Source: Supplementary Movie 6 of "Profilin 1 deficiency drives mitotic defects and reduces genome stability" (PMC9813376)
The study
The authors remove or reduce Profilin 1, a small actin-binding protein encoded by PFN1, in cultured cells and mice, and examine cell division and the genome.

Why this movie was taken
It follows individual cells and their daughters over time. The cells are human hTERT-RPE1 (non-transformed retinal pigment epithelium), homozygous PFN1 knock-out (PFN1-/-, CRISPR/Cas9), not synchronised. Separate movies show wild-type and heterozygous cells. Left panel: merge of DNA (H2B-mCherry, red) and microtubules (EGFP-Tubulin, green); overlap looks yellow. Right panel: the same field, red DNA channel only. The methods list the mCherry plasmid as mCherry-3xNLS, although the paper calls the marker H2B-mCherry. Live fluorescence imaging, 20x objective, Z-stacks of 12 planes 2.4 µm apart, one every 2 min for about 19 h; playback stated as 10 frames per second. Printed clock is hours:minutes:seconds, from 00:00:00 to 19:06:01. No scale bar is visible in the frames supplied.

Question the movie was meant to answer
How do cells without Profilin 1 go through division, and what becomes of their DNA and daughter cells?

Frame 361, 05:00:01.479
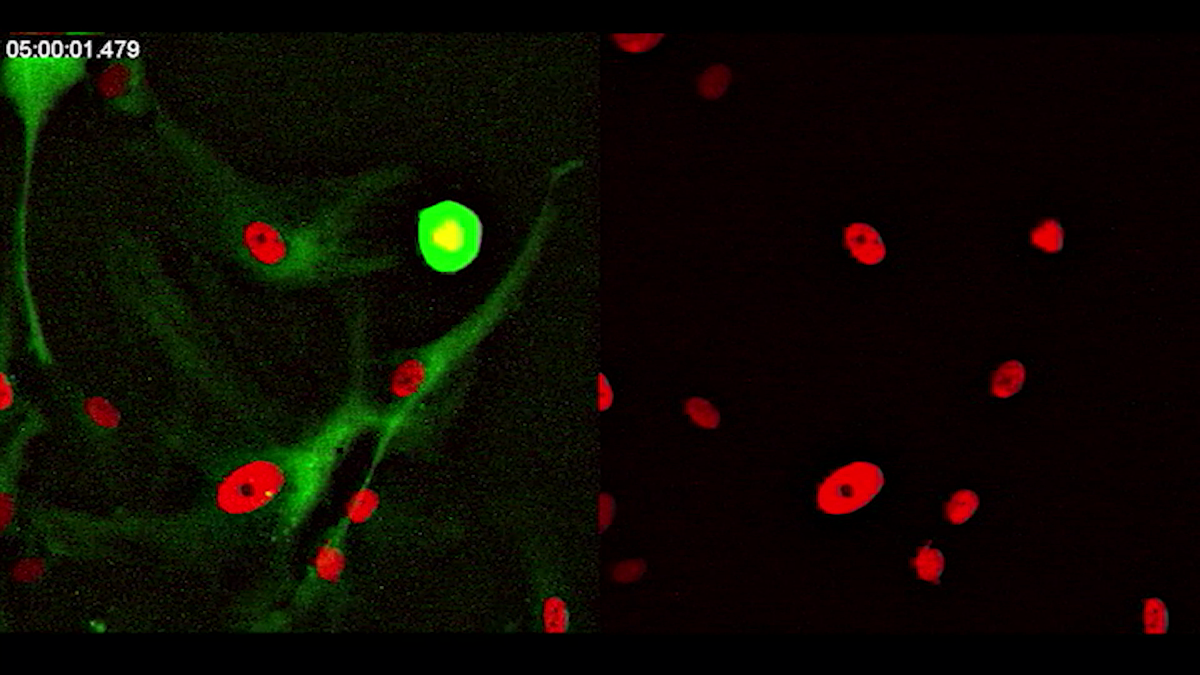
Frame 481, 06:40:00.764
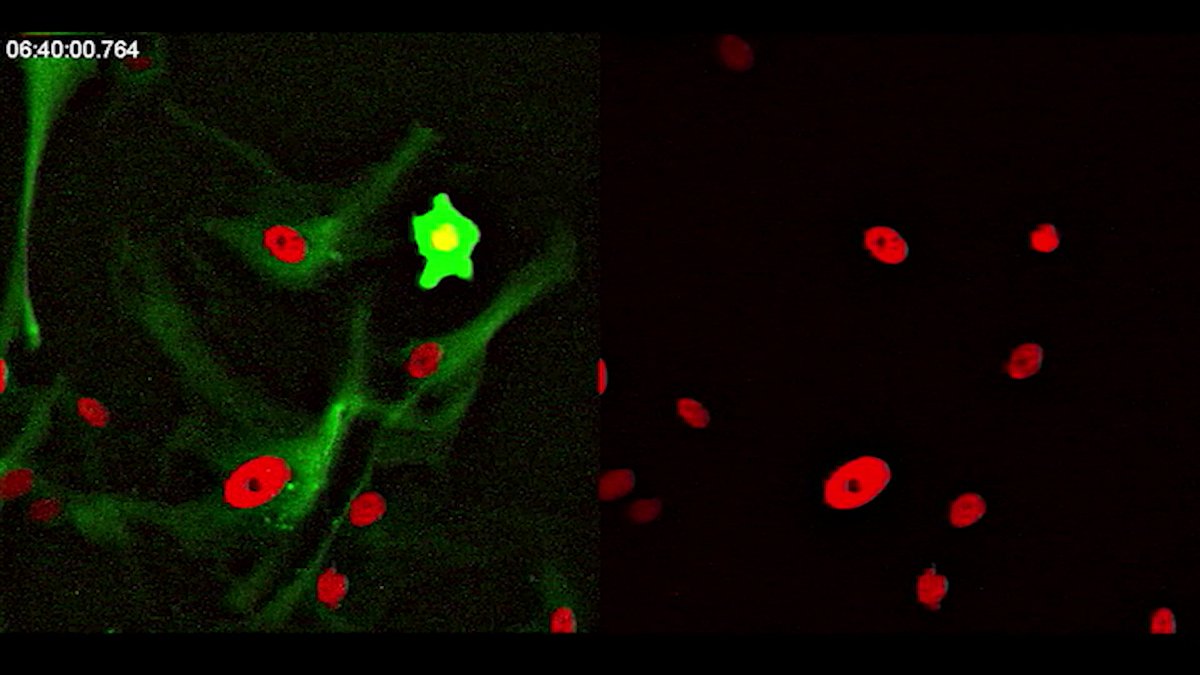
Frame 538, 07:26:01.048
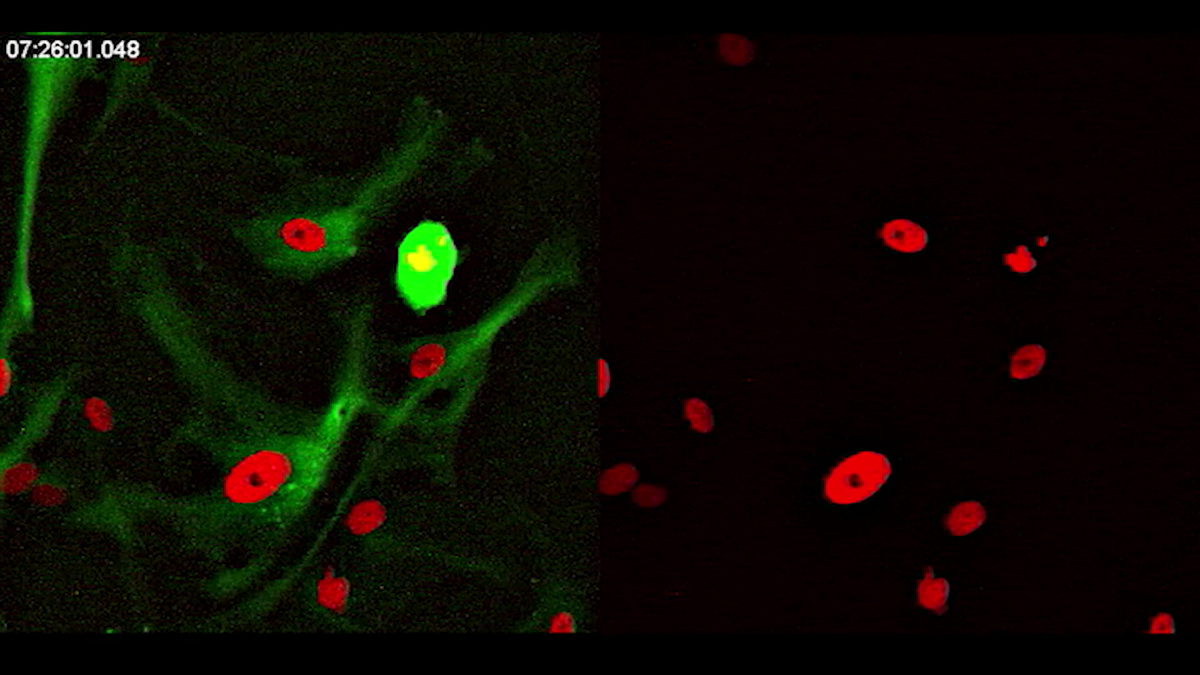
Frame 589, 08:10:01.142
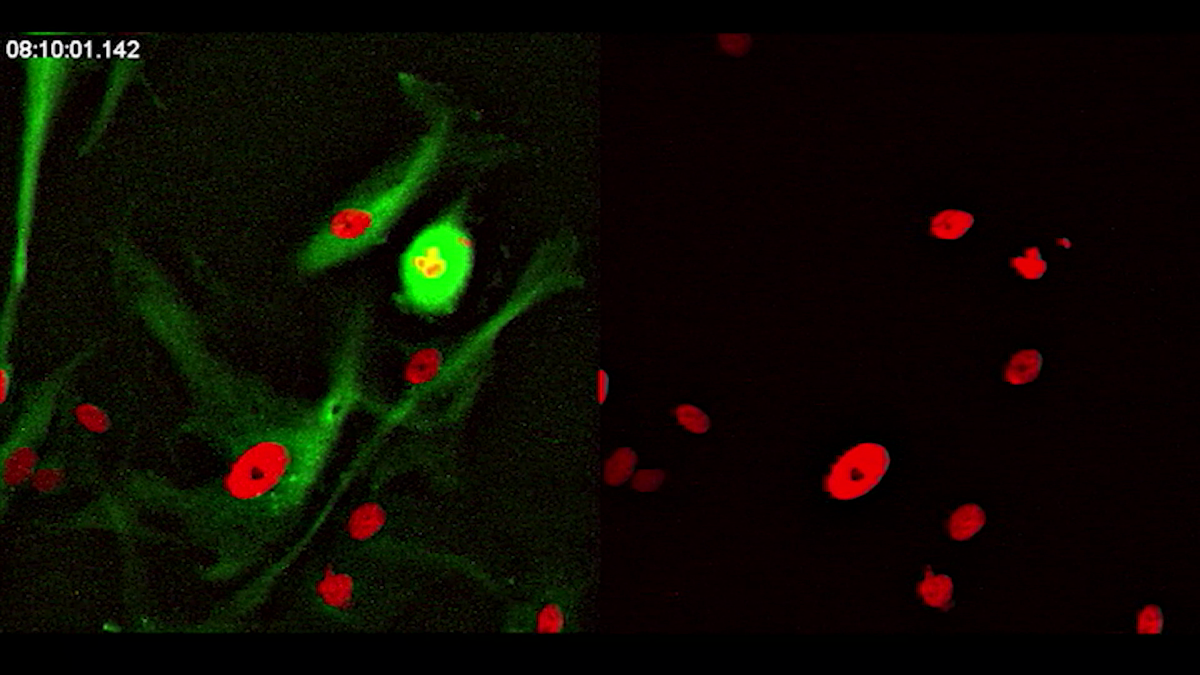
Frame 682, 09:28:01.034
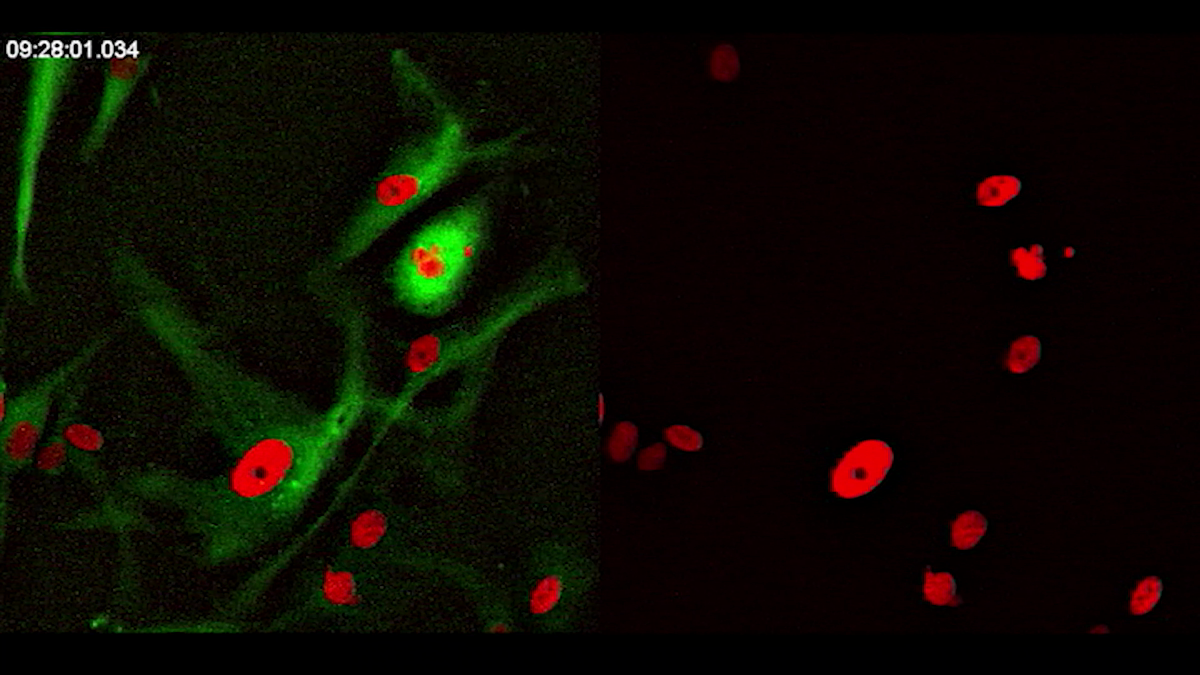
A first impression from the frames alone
A DNA piece is drawn off the condensed mass while the undivided cell throws out large surface lobes. Seen: corners become blunt protrusions by 6:40. By 7:04 a chain of rounded lobes has formed while a DNA projection leaves the main mass. By about 7:12-7:26 the DNA piece is separate and the lobes have merged into a smooth oval, with no furrow. Established: cortical contractility normally rises at mitotic exit, and weak cortex can herniate. Inference: the micronucleus may arise from an abortive exit in which cortical contraction and cytoplasmic flow, or late spindle forces, displace a chromosome group. It need not be a simple lagging chromosome. The coincidence in time does not show that flow moved the DNA, and sublethal apoptotic signalling is another possibility.

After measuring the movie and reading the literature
DNA piece escapes as stalled cell churns
In one cell lacking profilin 1, stuck rounded for about five hours, a small piece of DNA came into view beside the chromosomes while the cell bulged violently, but most of the piece's journey to the cell edge came after the bulging stopped, so the bulging is not shown to have caused the escape.

The cause could not be tested. Tubulin is saturated and there is no cyclin, myosin or drug experiment, so this movie cannot say whether flow, the spindle or chance moved the DNA. What follows is one cell of three mitoses seen in Movie 6.

Seen: a PFN1-/- cell rounds at about 1:20 and stays rounded with condensed DNA until about 6:30. It then throws out lobes, is most irregular at 6:50 (solidity 0.74 against 0.97-0.98) and is smooth again by 7:15, with no furrow. A DNA point appears at 6:45-6:48 and a piece is first resolved at 6:50-6:55, earlier than the finding's 7:04. It overlaps the mass again before being clearly apart by 7:15. The mass itself moves 1.0 px per 2.5 min before lobing, 6.3 px during and 1.1 px after.

Against the proposed mechanism: the piece stays 16-19 px from the mass while lobes exist and travels to 43 px by 7:53, after they have gone. It is not carried into the largest lobes. Total DNA signal falls to about half during lobing and recovers, so the mass may have turned and brought a hidden piece into view. The other two Movie 6 mitoses show no such lobes.

Better supported, still inferred: lobing accompanies failed mitotic exit. The cell then flattens and its DNA expands into a budded nucleus with a lasting micronucleus. One PFN1+/- cell in Movie 5, delayed about four hours, forms irregular lobes as its chromosomes split, and a DNA piece stays in a side lobe; but it divides, and a DNA projection came before anaphase. One Movie 7 division bulges broadly with a small DNA dot, a weak match. None of three WT divisions inspected had lobes, but they were not long delayed, so delay and genotype cannot be separated.

The strongest rival is a misaligned chromosome hidden in projection; these are frequent here. Apoptosis is unlikely, since the cell respreads and persists 12 h.

The authors list this cell as mitotic failure with chromosome extrusion and nuclear protrusions and show weaker cortical actin. I found no mention of lobes, and Supplementary Fig. 6 shows other cells. The nearest outside paper opened, PMC3206950, couples blebs to micronuclei in interphase; PMC4444126, seen only as an abstract, reports blebbing at metaphase exit. What is left as new is a coincidence in time in one cell.

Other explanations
1. Misaligned or polar chromosome, hidden in projection before lobing, left out of the nucleus at exit; lobing coincident (about 0.4). For: misaligned chromosomes are raised in these cells (Fig. 4f); red signal dip suggests rotation; later travel is after the lobes. Against: no separate DNA resolved from 6.0 h to 6.7 h.
2. Late spindle or abortive-anaphase pulling (about 0.25). For: piece is elongated and pointed. Not testable: tubulin saturated.
3. Sublethal apoptotic blebbing (about 0.08). Against: smooth again in about 40 min, respreads, persists 12 h; no caspase reporter.
4. Piece is an artefact (less than 0.03): it persists 12 h and jitter is corrected. The exact detachment time is less secure, as above.
5. Imaging damage contributing to the long arrest: cannot be excluded. The 3 WT divisions inspected looked smooth.

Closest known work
Opened: PMC9813376 (source) reports the same cell with DNA extrusion and failed mitosis; lobing is not mentioned.
Opened: PMC3206950 (passages), the nearest outside paper: a large cytoplasmic bleb coupled to nuclear budding and micronuclei in COLO 320DM cells. Same: bleb linked to chromatin expulsion. Differs: interphase, through lamina breaks, mainly double-minute DNA.
Not opened, abstract opening only: PMC4444126, Tumor Treating Fields cause uncontrolled blebbing coinciding with metaphase exit; electric fields, not profilin. PMC3763371 and PMC8490981, cortical actomyosin remodelling at mitotic rounding and exit. PMC7098889, mitotic slippage.
Left as new: only the timing, in one cell, of lobing against the known DNA extrusion. Because PMC4444126 was not read in full, even that may have close precedent.

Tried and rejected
Spindle direction: not readable, tubulin saturated. Jitter as the cause of DNA jumps: neighbours shift about 4 px, the 22 px jump remains. Separate piece before the lobes: none resolved from 6.0 h, but projection could hide one. Automatic solidity screen across movies: rejected as a lobing statistic because dividing pairs and attached neighbours also lower solidity; cells were then judged by eye, so the cross-movie comparison is not blinded or quantified. Distance readings near 74 px at about 9.0 h are a neighbouring nucleus and were discarded. Generality to the genotype: rejected, 2 of 3 Movie 6 mitoses lack lobes.

